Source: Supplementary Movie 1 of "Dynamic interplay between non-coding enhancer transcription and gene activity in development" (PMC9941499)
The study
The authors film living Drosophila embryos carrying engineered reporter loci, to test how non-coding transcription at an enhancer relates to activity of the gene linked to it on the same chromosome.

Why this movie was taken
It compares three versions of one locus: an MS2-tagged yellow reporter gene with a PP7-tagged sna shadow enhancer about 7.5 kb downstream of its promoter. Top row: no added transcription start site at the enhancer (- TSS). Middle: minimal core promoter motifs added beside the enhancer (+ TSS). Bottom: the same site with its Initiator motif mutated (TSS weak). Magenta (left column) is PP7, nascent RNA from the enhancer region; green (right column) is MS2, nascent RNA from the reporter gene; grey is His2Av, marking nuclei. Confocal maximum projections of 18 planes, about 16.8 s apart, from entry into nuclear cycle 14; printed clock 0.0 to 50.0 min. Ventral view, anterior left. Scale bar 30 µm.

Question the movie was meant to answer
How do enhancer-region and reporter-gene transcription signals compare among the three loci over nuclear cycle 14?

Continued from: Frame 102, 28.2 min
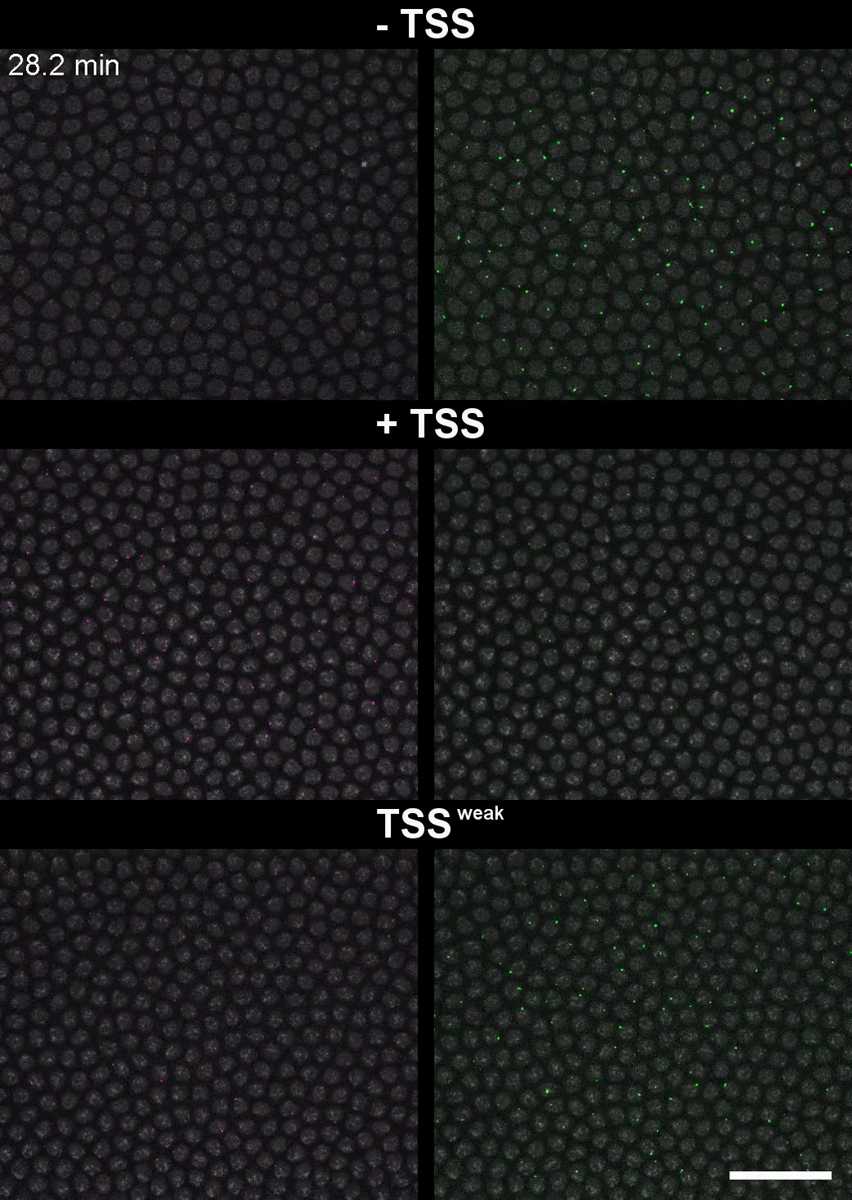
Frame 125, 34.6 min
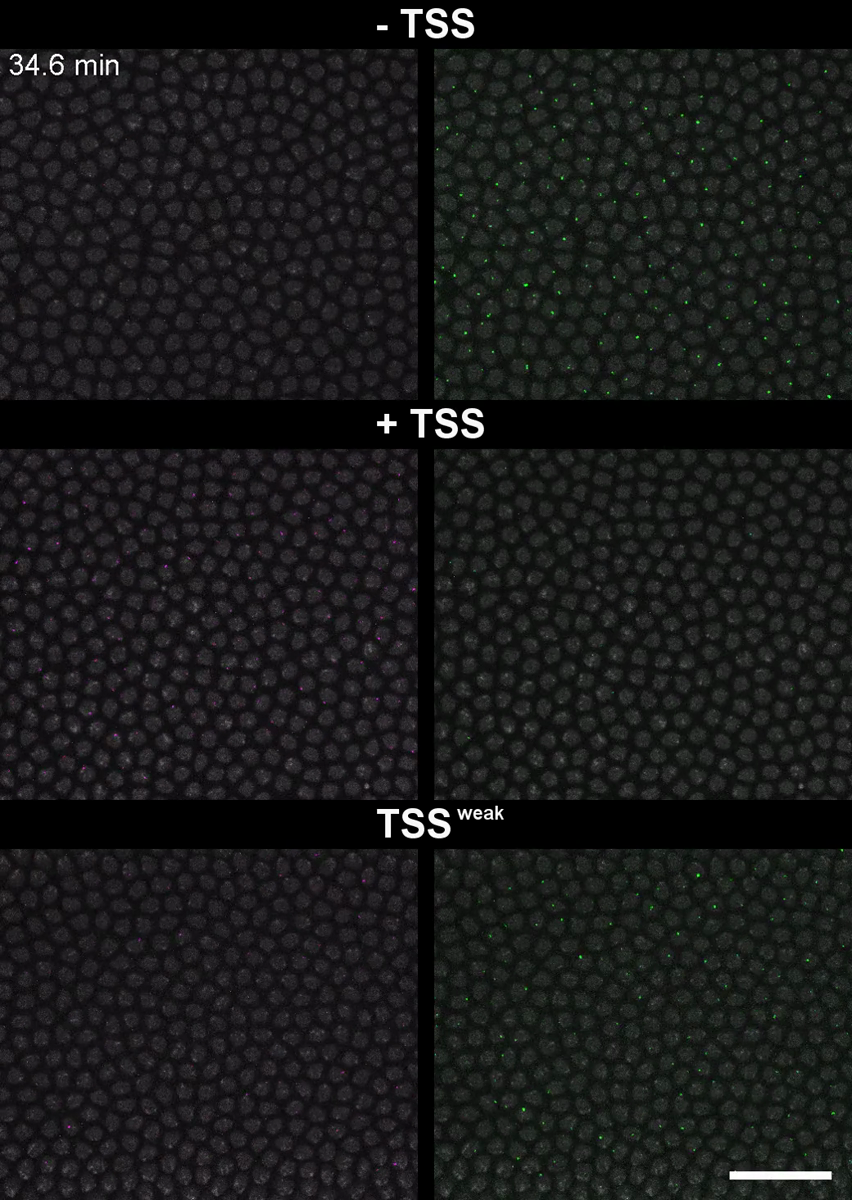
The yellow alleles in − TSS keep bursting, those in TSS weak begin to lose ground, and the + TSS locus quietens at both ends. In − TSS, bright MS2 spots remain widespread, but over 40% of those lit at 28.2 min have faded and others have come on. In TSS weak, bright MS2 spots thin abruptly near 30 min as that whole panel loses sharpness, so that step is probably focus; the number of MS2 nuclei holds until about 32 min and then falls modestly by 34.6. PP7 becomes sparser there too, so a rise in detectable enhancer transcription does not explain the loss.

In + TSS, PP7 thins by about a quarter, to roughly 65 spots, and MS2 falls from about nine nuclei to two. The enhancer region stays more active than its gene, but both decline together, so shared input to this locus may be falling. Candidates are less activator, or Snail, which in other work represses transcription through its own distal enhancer in cycle 14 (PMC12402238). Unbound MS2 coat protein is also lowest in this embryo, so weak gene signals could be missed.

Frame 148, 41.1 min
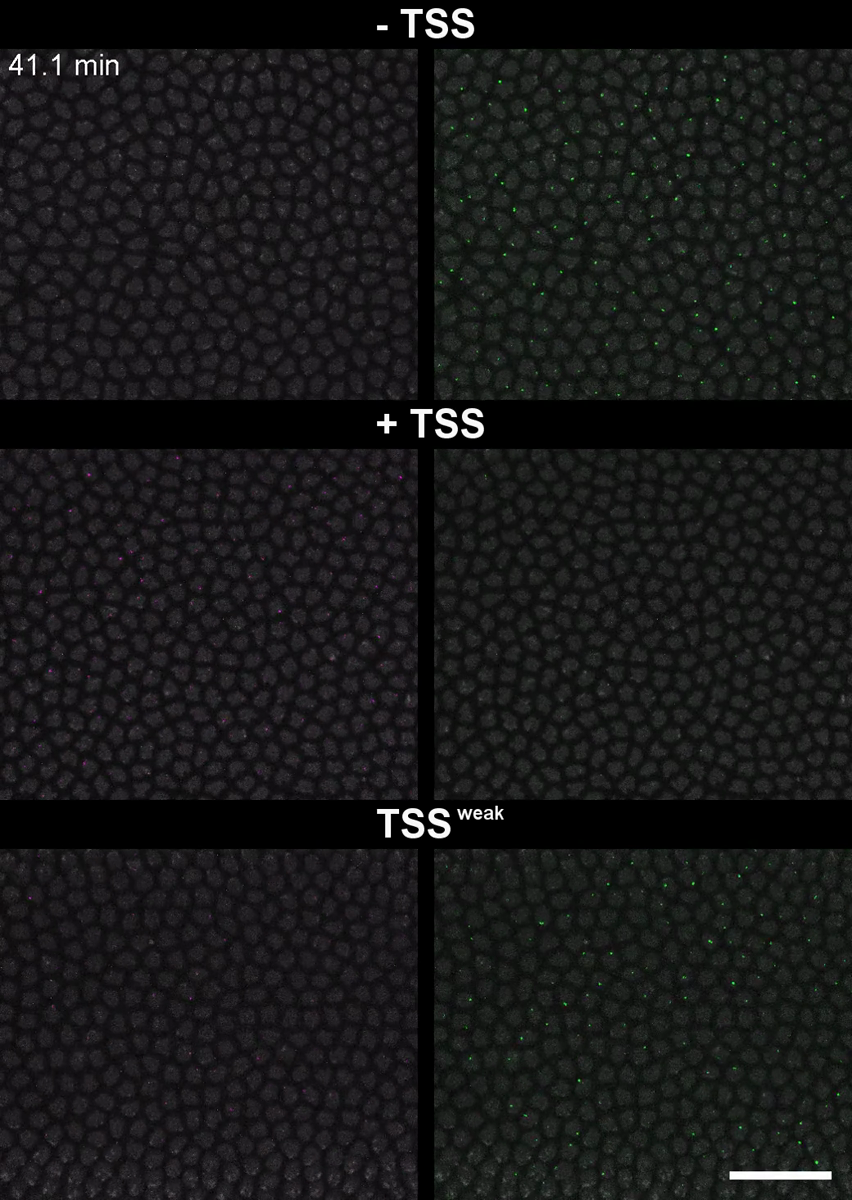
The TSS weak embryo keeps renewing yellow bursts, so the decline I described at 34.6 min now looks more like a fluctuation than a lasting loss. Its bright MS2 spots recover by about 38-39 min and, though slightly fewer again, remain scattered through the field at 41.1, in a largely different set of nuclei, while PP7 is barely detectable. In − TSS, MS2 stays widespread as alleles exchange bursts, still without convincing PP7, but it marks about a fifth fewer nuclei than at 34.6 min, so new bursts no longer fully replace those that end. Both loci still receive enough activator input to reinitiate.

In + TSS, PP7 marks fewer nuclei, but several spots are as distinct as before or brighter. Photobleaching alone would not produce that, so enhancer initiation has probably become less frequent rather than uniformly weaker. MS2 remains nearly absent, and the gene is still not released.

His2Av nuclei have become more angular, clearest in + TSS. In other work, late cycle 14 nuclei elongate and their envelopes wrinkle as cells form, which probably explains this, although membranes are not labelled here.

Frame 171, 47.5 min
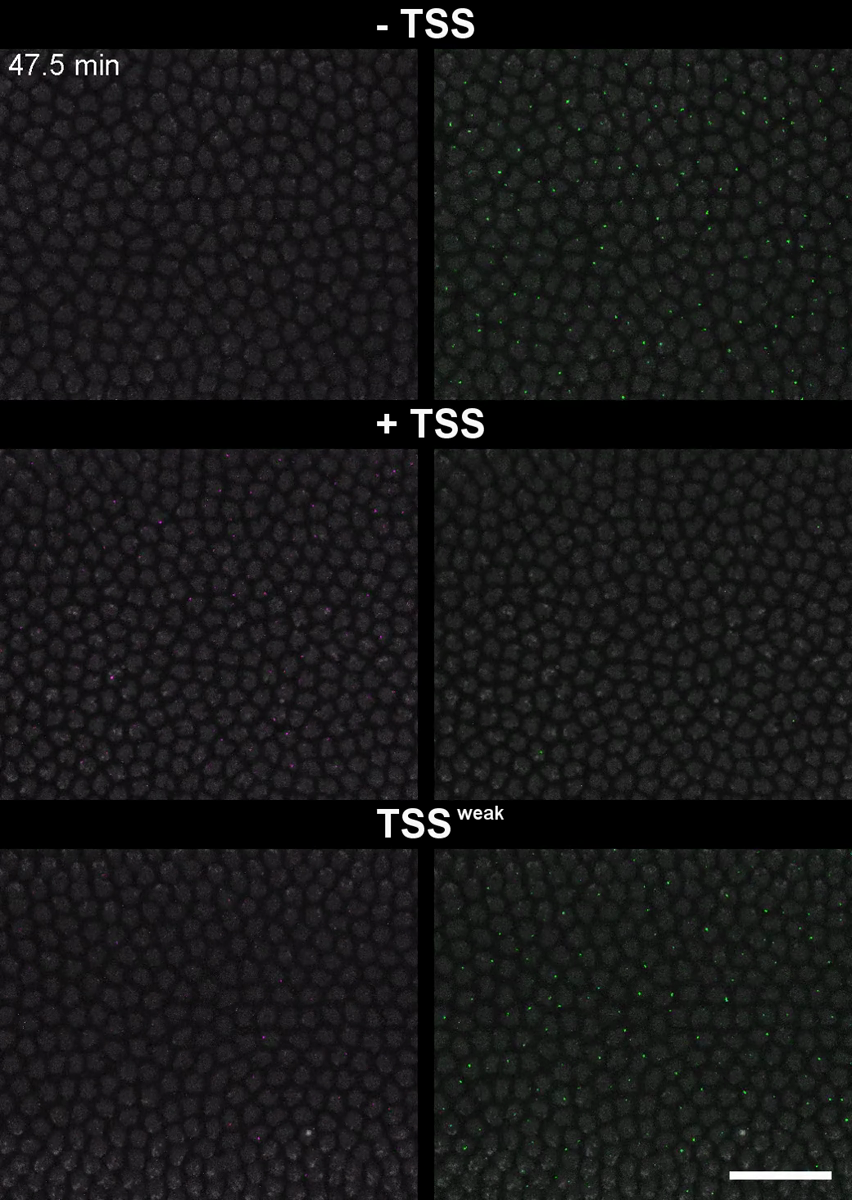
The yellow alleles in − TSS and TSS weak still renew their bursts this late in cycle 14. Bright MS2 spots stay scattered through both embryos, with about half of the set replaced, so the locus has kept enough activator input to reinitiate. TSS weak shows only a handful of PP7 spots, while its MS2 rises slightly from about 45 min, which supports reading its dip near 34 min as a fluctuation.

In + TSS, PP7 spots still fire in scattered nuclei, most of them faint and in different nuclei from 41.1 min, so enhancers keep reinitiating, though in slightly fewer nuclei than before. Its gene shows only a few weak MS2 spots, too few to count as release.

His2Av nuclei look rounder in − TSS and carry brighter foci in part of + TSS, possibly as they shift in depth during cellularization. They do not yet crowd toward the midline, so I see no ventral furrow. One compact His2Av-bright body appears in TSS weak at about 43 min and dims briefly near 47 before returning, perhaps condensed chromatin from a damaged nucleus near the edge of the imaged depth.

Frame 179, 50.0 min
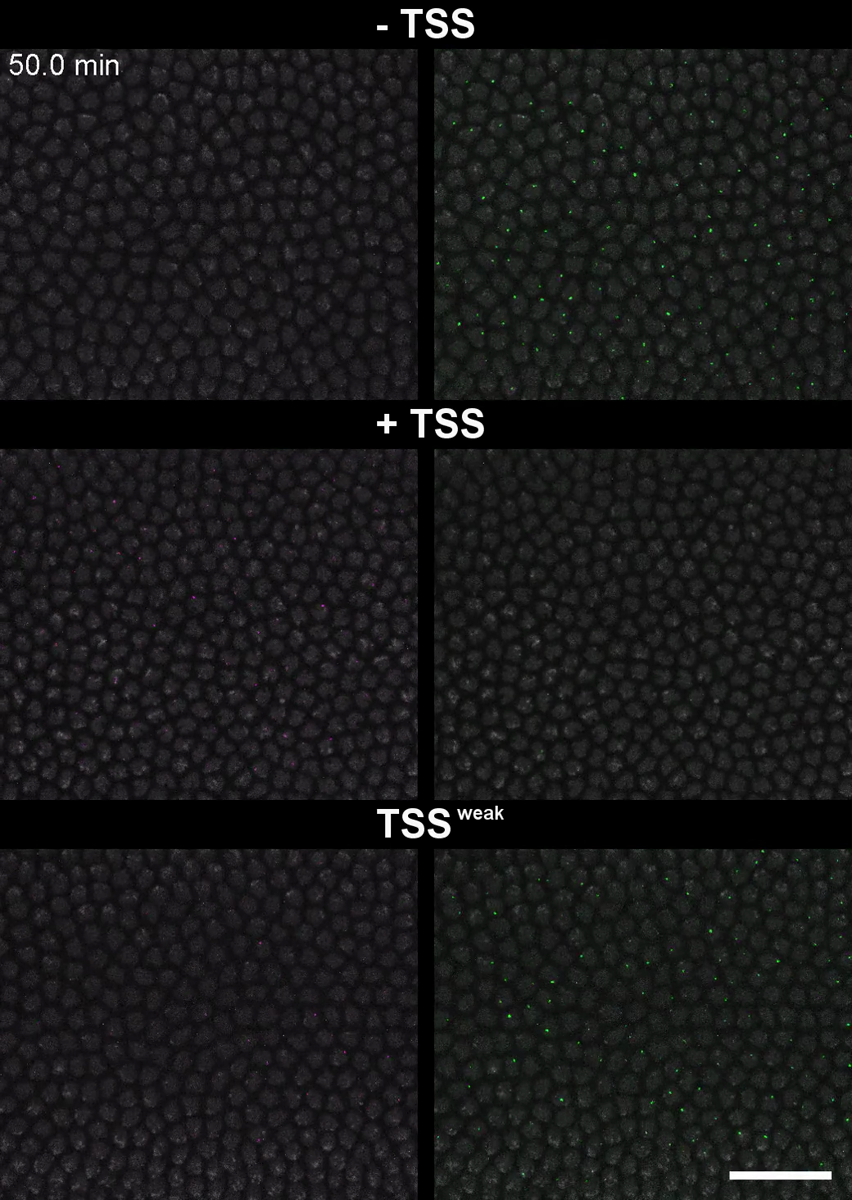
The yellow alleles without an added start site are still bursting at the end of the recording: − TSS has MS2 in about a third of its nuclei, but within 2.5 min roughly a third of its bright spots have faded and others have lit up. Individual active periods therefore remain short, and the population stays active because alleles keep reinitiating. TSS weak also keeps MS2 in about a quarter of its nuclei, with only a handful of faint PP7 spots.

In + TSS, PP7 has thinned to about thirty mostly faint spots and MS2 is almost absent, so low enhancer transcription still does not release the gene. Across these three embryos, the added start site goes with more enhancer RNA and fewer yellow bursts, and mutating its Initiator restores many of them but not the full − TSS level. That fits promoter competition or transcriptional interference, which this movie cannot separate.

The His2Av-bright body in TSS weak is still visible one frame earlier and missing only at 50.0 min. It has faded and returned before, so its fate is undecided. Nuclei still show no furrowing.

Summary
In these syncytial embryos, the sna shadow enhancer activates yellow from about 7.5 kb away, and nascent RNA reports transcription of yellow (MS2) and of the enhancer region (PP7). At 0.0 min, just after mitosis, neither is detectable. The first spots appear about 3 min later, and by 6.4 min the loci differ. In − TSS, yellow fires in about 50 nuclei without convincing PP7. In + TSS, PP7 marks over 100 nuclei and MS2 about ten. TSS weak starts in between, but its PP7 halves by 12.8 min and its MS2 spreads after about 15 min.

Yellow in − TSS and TSS weak then bursts asynchronously: alleles fade over minutes while others light up. − TSS peaks near 25-32 min with MS2 in about half its nuclei and then declines slowly; a dip in TSS weak near 34 min recovers by 38-39 min. In + TSS, PP7 peaks near 9 min, dims to a plateau, and thins after about 27 min. MS2 stays near ten nuclei until about 30 min and then almost disappears. His2Av nuclei enlarge early and become more angular late, probably as cells form.

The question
Yellow is most active in − TSS, which shows almost no enhancer-region signal. + TSS shows the reverse, and TSS weak has sparse PP7 with MS2 partly restored, to roughly 55-80% of the − TSS spot number once it has spread. Over the cycle, about 96% of followed nuclei show MS2 in − TSS, 81% in TSS weak and 19% in + TSS. The frames at 19.3, 27.9 and 34.6 min show this best; 0.0 min gives the spot-free baseline, and 50.0 min shows the MS2 difference persisting after + TSS PP7 has thinned.

The movie answers the comparison clearly, but only partly as a general result: there is one embryo per construct, and coat-protein background differs between embryos and falls with time. It links enhancer initiation with reduced gene activity but cannot separate promoter competition from transcriptional interference.

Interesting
1. In + TSS, PP7 thins between 9 and 50 min without MS2 rising; after 30 min both fall together. The start site may hold the enhancer or polymerase even between its bursts, or shared input may fall: less activator, or Snail repressing through the shadow enhancer, as in other work (PMC12402238). I am fairly sure of the pattern, less of the cause, since photobleaching may contribute. Test: remove the start site or block its initiation mid-cycle and ask whether yellow recovers.

2. In + TSS, yellow can still burst: two nuclei held strong MS2 for several minutes between 13 and 23 min, mostly without PP7. MS2 active periods are about twelve times rarer per nucleus than in − TSS (0.3 against 3.6), but their typical length (about 3 against 4 min) and peak brightness drop by only about a quarter to a third. The added site therefore probably lowers burst frequency most, although faint bursts may be missed. Test: fit burst parameters across replicate embryos.

3. In TSS weak, PP7 falls by 12.8 min but MS2 spreads only after about 15 min. Early enhancer initiation may delay yellow, or the gene may need time to accumulate factors. Between about 13 and 29 min, nuclei with PP7 show MS2 less often than nuclei without it (17% against 24%), a modest hint of exclusion at single loci that + TSS, with its few MS2 spots, does not show. Test: replicate embryos aligned to mitosis, with activator levels imaged.

